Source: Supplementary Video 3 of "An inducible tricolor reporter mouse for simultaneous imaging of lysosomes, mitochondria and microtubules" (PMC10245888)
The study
The authors build a Cre-dependent mouse reporter, ROSA-Kaleidoscope, that labels three subcellular structures in the same cell, and use it to study cell types in native tissues, mainly the lung.

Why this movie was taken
It is part of the live imaging of the reporter in fresh tissue. Sox9-CreER and tamoxifen switch it on in sparse epithelial progenitors of embryonic mouse lung (E12.5 or E13.5), kept as an explant at 37°C. Blue is BFP-Lamp1 (lysosomes), red is MLS-mKate2 (mitochondria), green is EGFP-alpha-Tubulin (microtubules); unlabelled cells are dark. One merged panel, spinning disc confocal, 40x air objective, deconvolved. 61 frames; the paper describes imaging over several hours, but the frame interval is not given here. The small printed clock appears to run from 0 to 1 min, so it is probably not calibrated. The scale bar appears to read 20 µm. The video number is inferred from the file order and the merged colours.

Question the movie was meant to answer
Can the three labels be followed together in living lung epithelial cells, and how do the labelled structures behave over time?

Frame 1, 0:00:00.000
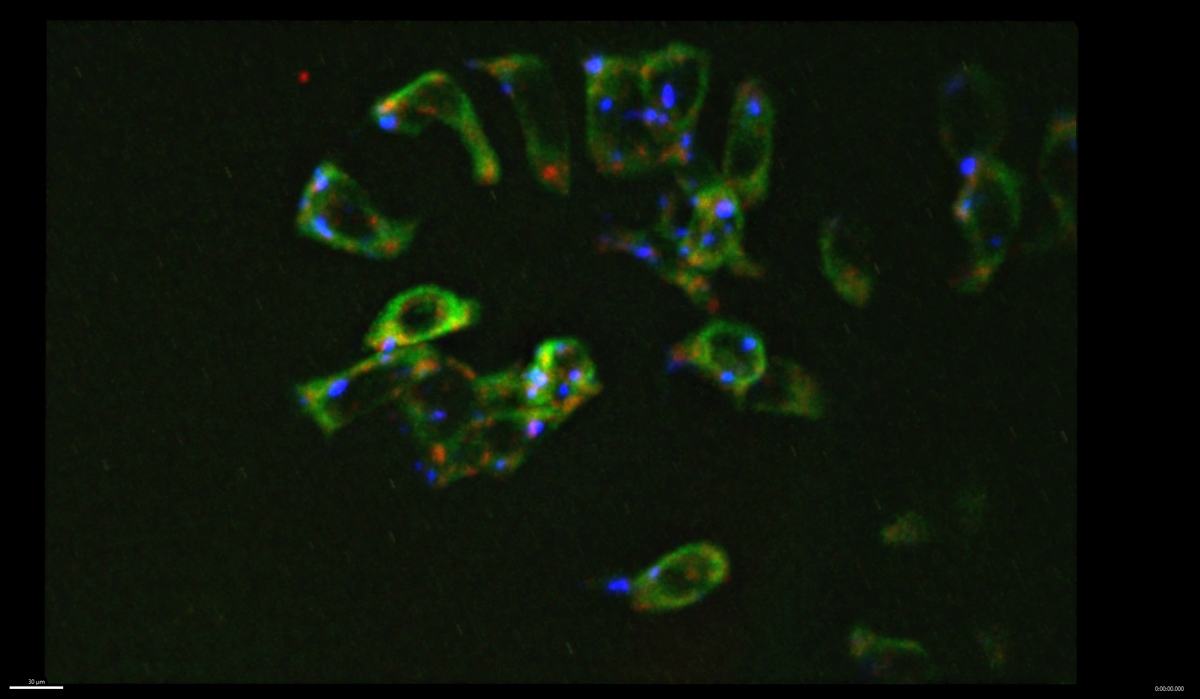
These are Sox9-lineage progenitors of the embryonic lung epithelium, the dividing cells at the branching tips that build the airway and alveolar lining. In this epithelium such cells normally span from the lumen to the basement membrane, and their nuclei shift along that axis as they cycle. Microtubules shape the cell and serve as tracks on which motors carry mitochondria, which supply ATP, and lysosomes, which degrade and recycle material. Because tamoxifen switched the reporter on in only some cells, each can be seen against unlabelled neighbours, and the movie can test whether the three systems move independently or are reorganised together.

At the start, most labelled cells look to be in interphase: EGFP-tubulin fills the cytoplasm around a dark oval, probably the nucleus, and no clear spindle is visible. Several cells are elongated or tapered, as expected of a crowded columnar epithelium cut at varied angles. Mitochondria form patches beside the nucleus and in the tapered ends. BFP-Lamp1 marks a few large bodies per cell, often gathered at one end, which suggests polarised positioning, though apical and basal sides cannot be assigned here. One compact, tubulin-bright cell in the central cluster is crowded with lysosomes; one frame cannot say whether it is stressed, rounding up or simply seen end-on.

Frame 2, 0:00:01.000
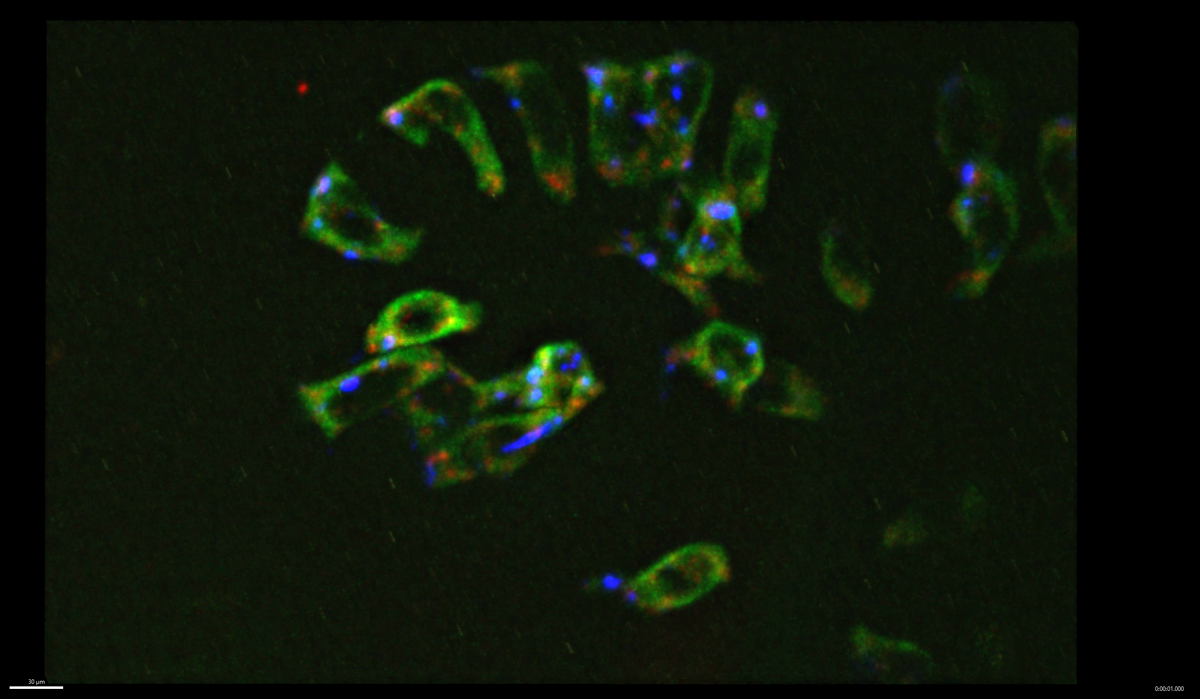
The lysosomes are rearranging faster than the cells that contain them. Over one interval the progenitors keep their shapes and their EGFP-tubulin outlines, and mitochondria stay mostly beside the nucleus and in the tapered ends, while many BFP-Lamp1 bodies change position or shape. This fits motor-driven transport (in other cells, dynein and kinesin carry lysosomes along microtubules), although single tracks are not resolved here and some bodies may simply have moved through the focal plane.

The clearest case is the lowest cell of the central cluster. Where a compact lysosome sat at its inner end, a long Lamp1 streak now lies along the cell's edge. It could be a lysosome drawn into a tubule, several lysosomes lined up, or one smeared by moving during exposure. Elsewhere, the elongated Lamp1 body in the leftmost cell has given way to smaller, separate spots.

The compact, lysosome-rich cell has neither rounded up nor formed a spindle, so there is no sign of mitosis yet.

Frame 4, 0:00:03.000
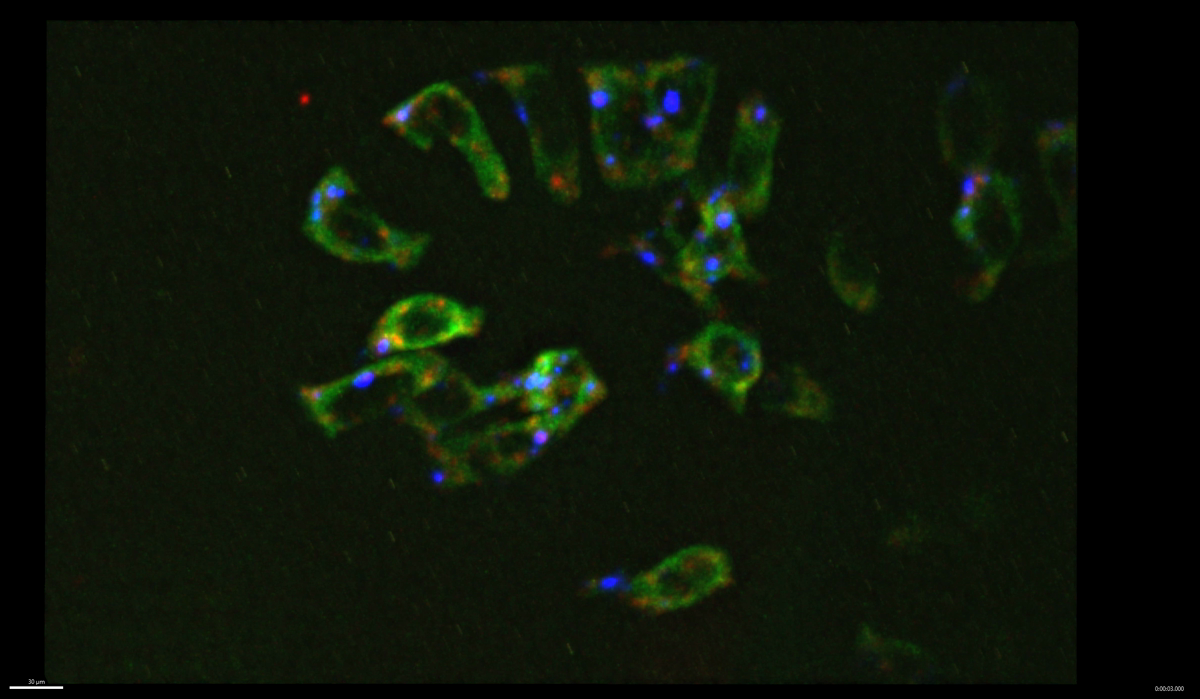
The lysosomes keep redistributing within cells whose architecture holds steady. In the lowest cell of the central cluster, the long Lamp1 streak has gone by the next time point, and one compact body stays at the inner end. The streak was therefore a brief state: a short-lived tubule, a passing line-up or motion smear all still fit, but a lasting elongated lysosome does not.

In the broad labelled area at the top of the arc, which may be two adjoining cells, many scattered Lamp1 spots give way to fewer, larger bodies. Lysosomes may be clustering or fusing, although small ones leaving the focal plane would look similar. The large body in the cluster to the right does the reverse, separating into several spots.

Cell-level polarity persists: several cells of the arc keep lysosomes near their outer ends, and one keeps a mitochondrial patch at its inner tip. This suggests local shuffling within a stable microtubule-based layout. No spindle or rounding is evident.

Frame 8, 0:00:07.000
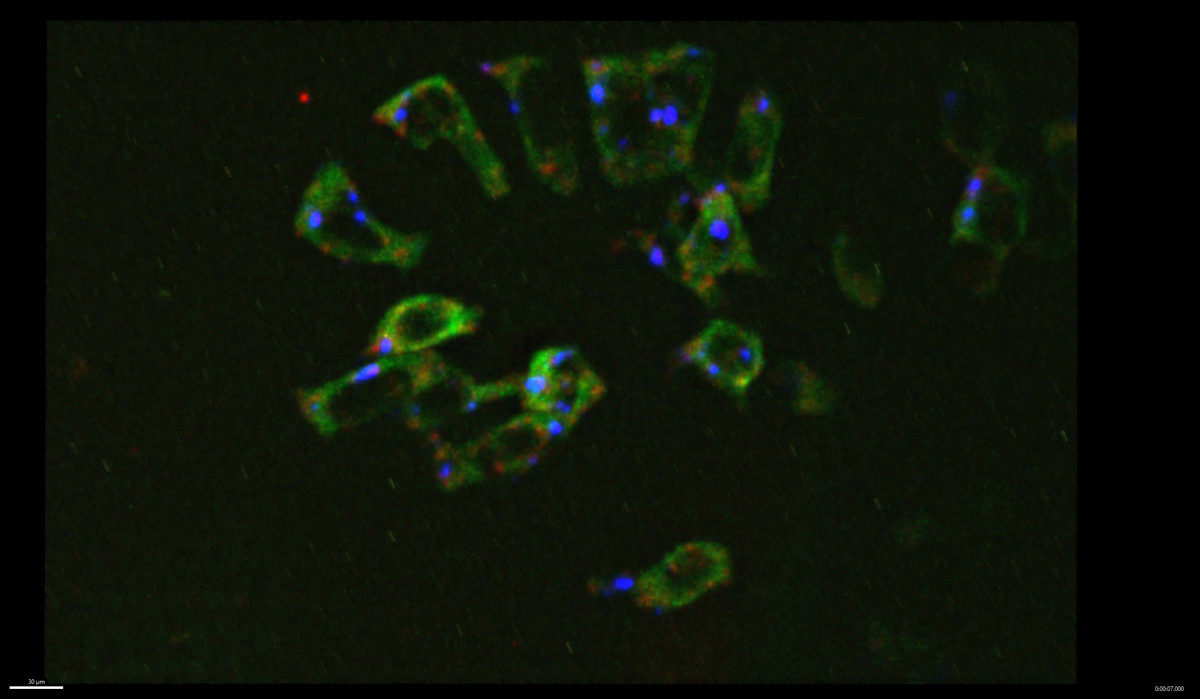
The progenitors now show lysosomes gathering into fewer, larger bodies, the best support so far for clustering or fusion. In the star-shaped cell at the arc's right side, two separate Lamp1 bodies become one elongated mass within a time point, and this compacts into a single large body. In the compact cell of the central cluster, a scatter of spots resolves more gradually into one dominant body, a streak and a few small spots. Contact need not mean fusion: in the broad area at the top of the arc, two large bodies close up yet stay distinct.

Not all movement is inward clustering. In the leftmost cell, one lysosome stays at the outer end while two now line its inner edge. In the isolated bottom cell, the lysosome that had edged outward along the narrow process reverses toward the cell body, probably by motor transport along microtubules, though tubulin tracks are not resolved.

Mitochondria are shifting too. In the arc cell beside the broad area, the inner-tip patch drops from about a third to a fifth of that cell's mKate2 signal, while the tip's share of tubulin barely changes, so the patch is probably dispersing, not just leaving focus. There is still no rounding or spindle.

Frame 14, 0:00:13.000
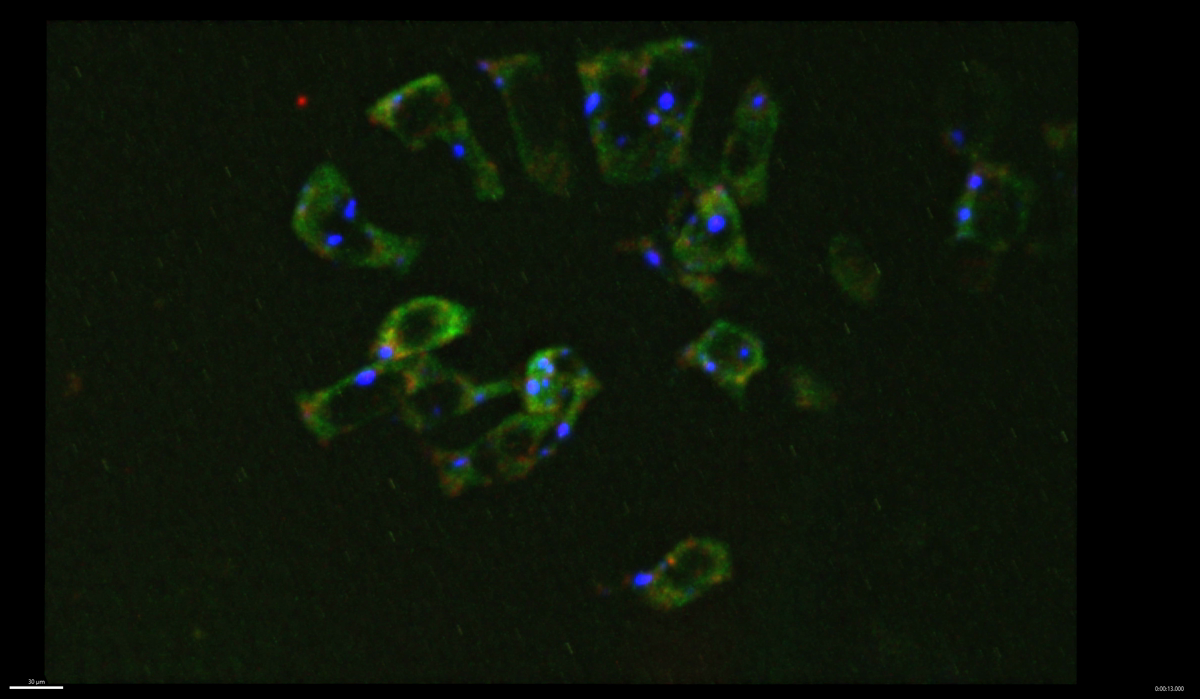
The progenitors are moving lysosomes in bursts and pauses, and over distances that cross much of a cell. In the curved arc cell with a long inward process, the Lamp1 body beside the nucleus fades as one appears partway down the process a time point later, where it stays. A rapid run followed by docking fits motor transport, though a second lysosome entering focus could look the same. In the isolated bottom cell, the lysosome keeps advancing and reaches the neck of the cell body.

Clustering proves partly reversible. The paired bodies at the top of the arc separate, and the compact cell's dominant body resolves into several spots, so these were probably contacts, not fusions. The star-shaped cell's single mass persists, leaving fusion possible there.

The leftmost cell loses its outer-end lysosome as one appears beside the dark, probably nuclear, region, passing through an intermediate position, so the outer-end polarity I described is less fixed than it seemed.

Traffic as a whole is slowing: about a quarter of the brightest Lamp1 bodies now shift clearly between time points, against more than half at the start. Mitochondria also thin out in the curved cell's process faster than its tubulin does, and the arc's bright inner-tip patch has dispersed. No spindle appears.

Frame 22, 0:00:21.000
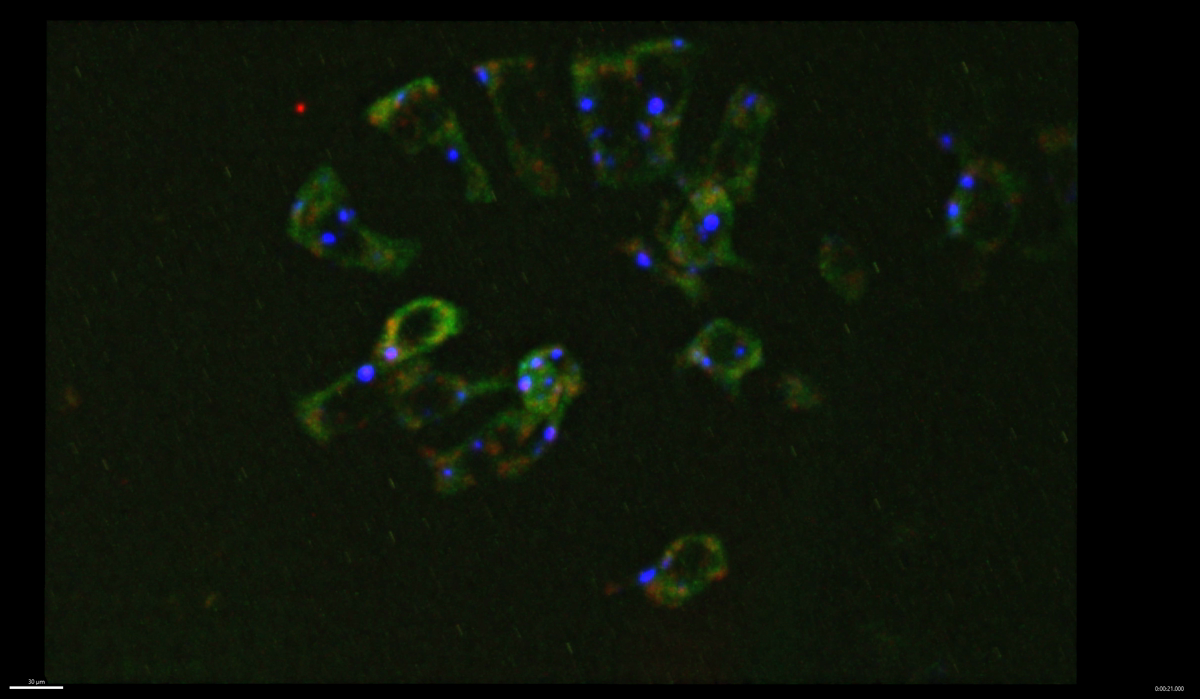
The progenitors are now mostly holding lysosomes in place, while a few regions release smaller ones. Only about one in eight of the brightest Lamp1 bodies shifts clearly per time point, half the earlier rate. The lysosome that ran down the inward process of the curved arc cell stays put, and the one in the isolated bottom cell has stalled at the neck of the cell body. Such long pauses fit lysosomes that are tethered or have motors in balance, though neither can be seen here.

The broad area at the top of the arc does the opposite. The large Lamp1 body along one side shrinks as a row of small spots builds up over several time points along the same edge, toward the inner end. Fragments or clustered lysosomes may be moving along microtubules beside the cortex; lysosomes entering focus remain an alternative.

The compact cell's lysosomes stay dispersed as separate bodies, strengthening the view that its earlier dominant body was a cluster. The star-shaped cell's main body persists, now with a small body against it.

The compact cell's EGFP-tubulin changes from an angular shape with a dark region to an evenly filled oval, through slight rounding or a shift of the imaged plane off the nucleus. Mitochondria keep rearranging around the nuclei more than the paused lysosomes do, and no cell forms a spindle.

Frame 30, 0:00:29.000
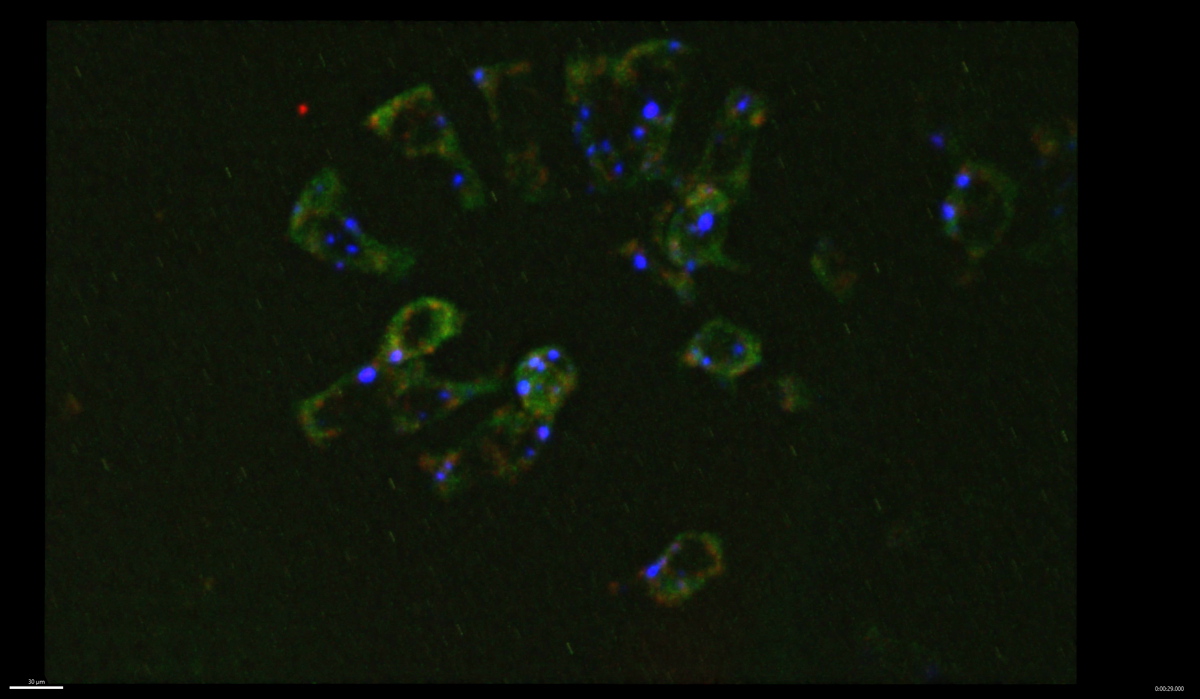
The progenitors still hold most lysosomes in place: the low rate of movement set in the last interval continues, with only about one in ten of the brightest Lamp1 bodies shifting clearly per time point. Individual lysosomes do move, so the stalls are not permanent anchoring. In the curved arc cell, the Lamp1 body halfway down the inward process stays put for most of this interval, then shifts further toward the tip near its end. Behind it, a dimmer body leaves the outer edge, skirts the dark nuclear region to the process base, then backs away. Pause, renewed travel and reversal fit motors engaging intermittently on microtubules, although neither is resolved here.

Dispersal also spreads. In the broad area at the top of the arc, the large body along one edge dwindles and several small spots now extend from that edge across the inner end, while the large body opposite persists. In the leftmost cell, two lysosomes give way to four, some nearer its inward extension. Clusters coming apart or lysosomes fragmenting would explain this, as would small ones entering focus.

The star-shaped cell keeps its large body, so the response is local to each cell or region. Mitochondria keep rearranging locally around the nuclei, and no spindle appears.

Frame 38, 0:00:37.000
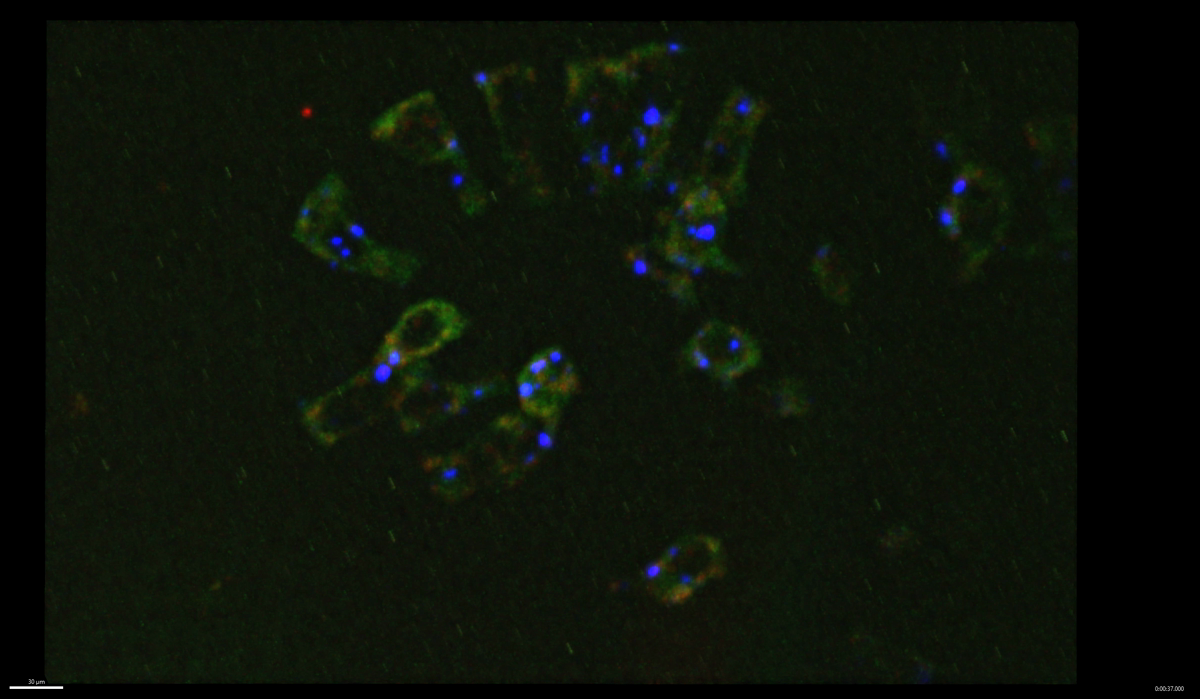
The progenitors are now sending lysosomes into their tapered processes in steps, while other lysosomes draw together. In the cell whose process points at the compact cell, a Lamp1 body enters the process, holds for several time points, then appears further out. In the curved arc cell, the dimmer body goes back to the outer corner, then returns and settles at the base of the inward process, while the one ahead stays put. Runs, pauses and reversals fit intermittent motor transport on microtubules, though a faint second body early in the first process makes a lysosome entering focus possible.

The slowest, steadiest movement is in the left part of the central cluster, where a large body gradually closes on the one at the neck of the oval cell. They nearly touch but stay distinct; if they lie in different cells, as seems possible, they cannot fuse. At the lowest cell's outer end, a small group becomes one compact body. In the compact cell, the small bodies in the interior fade and the remaining large ones line one edge, so its lysosomes are becoming polarised.

Mitochondria stay around the nuclei as a group but change pattern from one time point to the next, and still no spindle forms.

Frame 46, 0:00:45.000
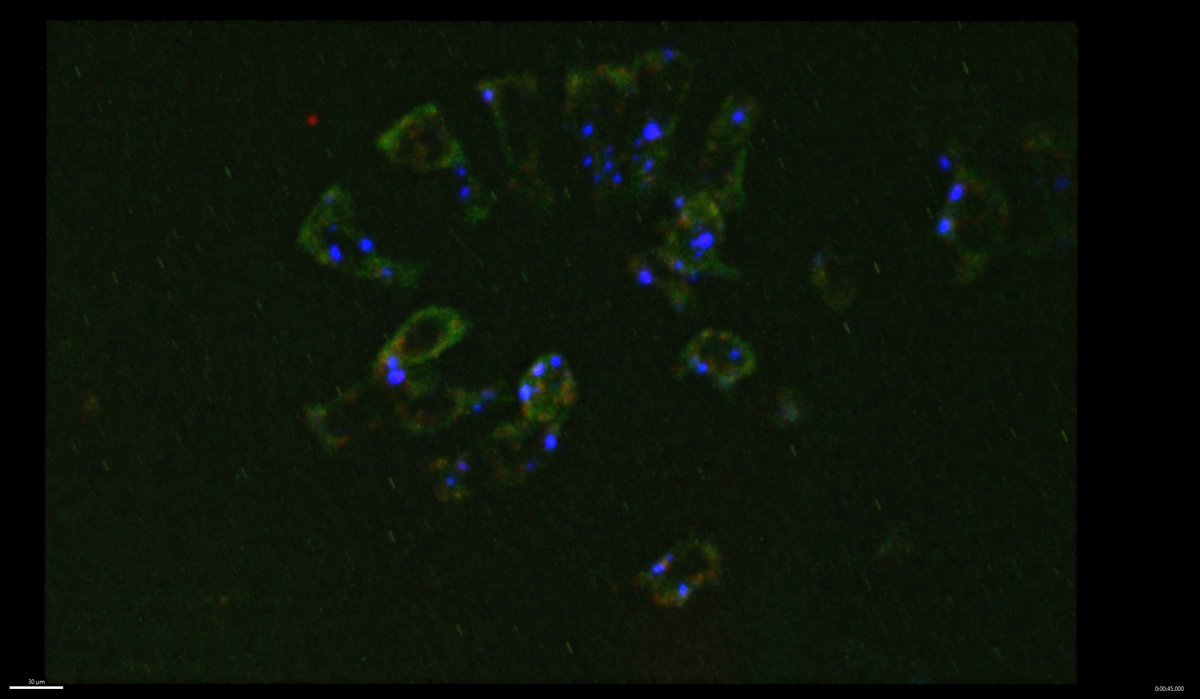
The progenitors keep feeding lysosomes into their inward processes, where the lysosomes queue rather than merge. In the curved arc cell, the trailing Lamp1 body runs down from the process base, closes on the stationary one ahead, then holds a small gap. Because only the follower moves relative to its cell, slight tissue drift cannot explain this; separate motor engagement on microtubules probably does. In the leftmost cell, a dim body appears partway down the inward process and stays, by transport or by entering focus, while the cluster nearer the nucleus resolves into one larger body and a neighbour.

Contact still does not commit lysosomes to fusion. The lowest cell's outer-end body separates into two, so its earlier compaction was probably clustering. The pair at the oval cell's neck presses together but stays distinct, and the star-shaped cell's main mass now looks lobed, weakening the case for fusion there.

Mitochondria make no comparable long run, but their pattern around the nuclei keeps remodelling and changes more between time points than that of the mostly parked lysosomes. No spindle forms.

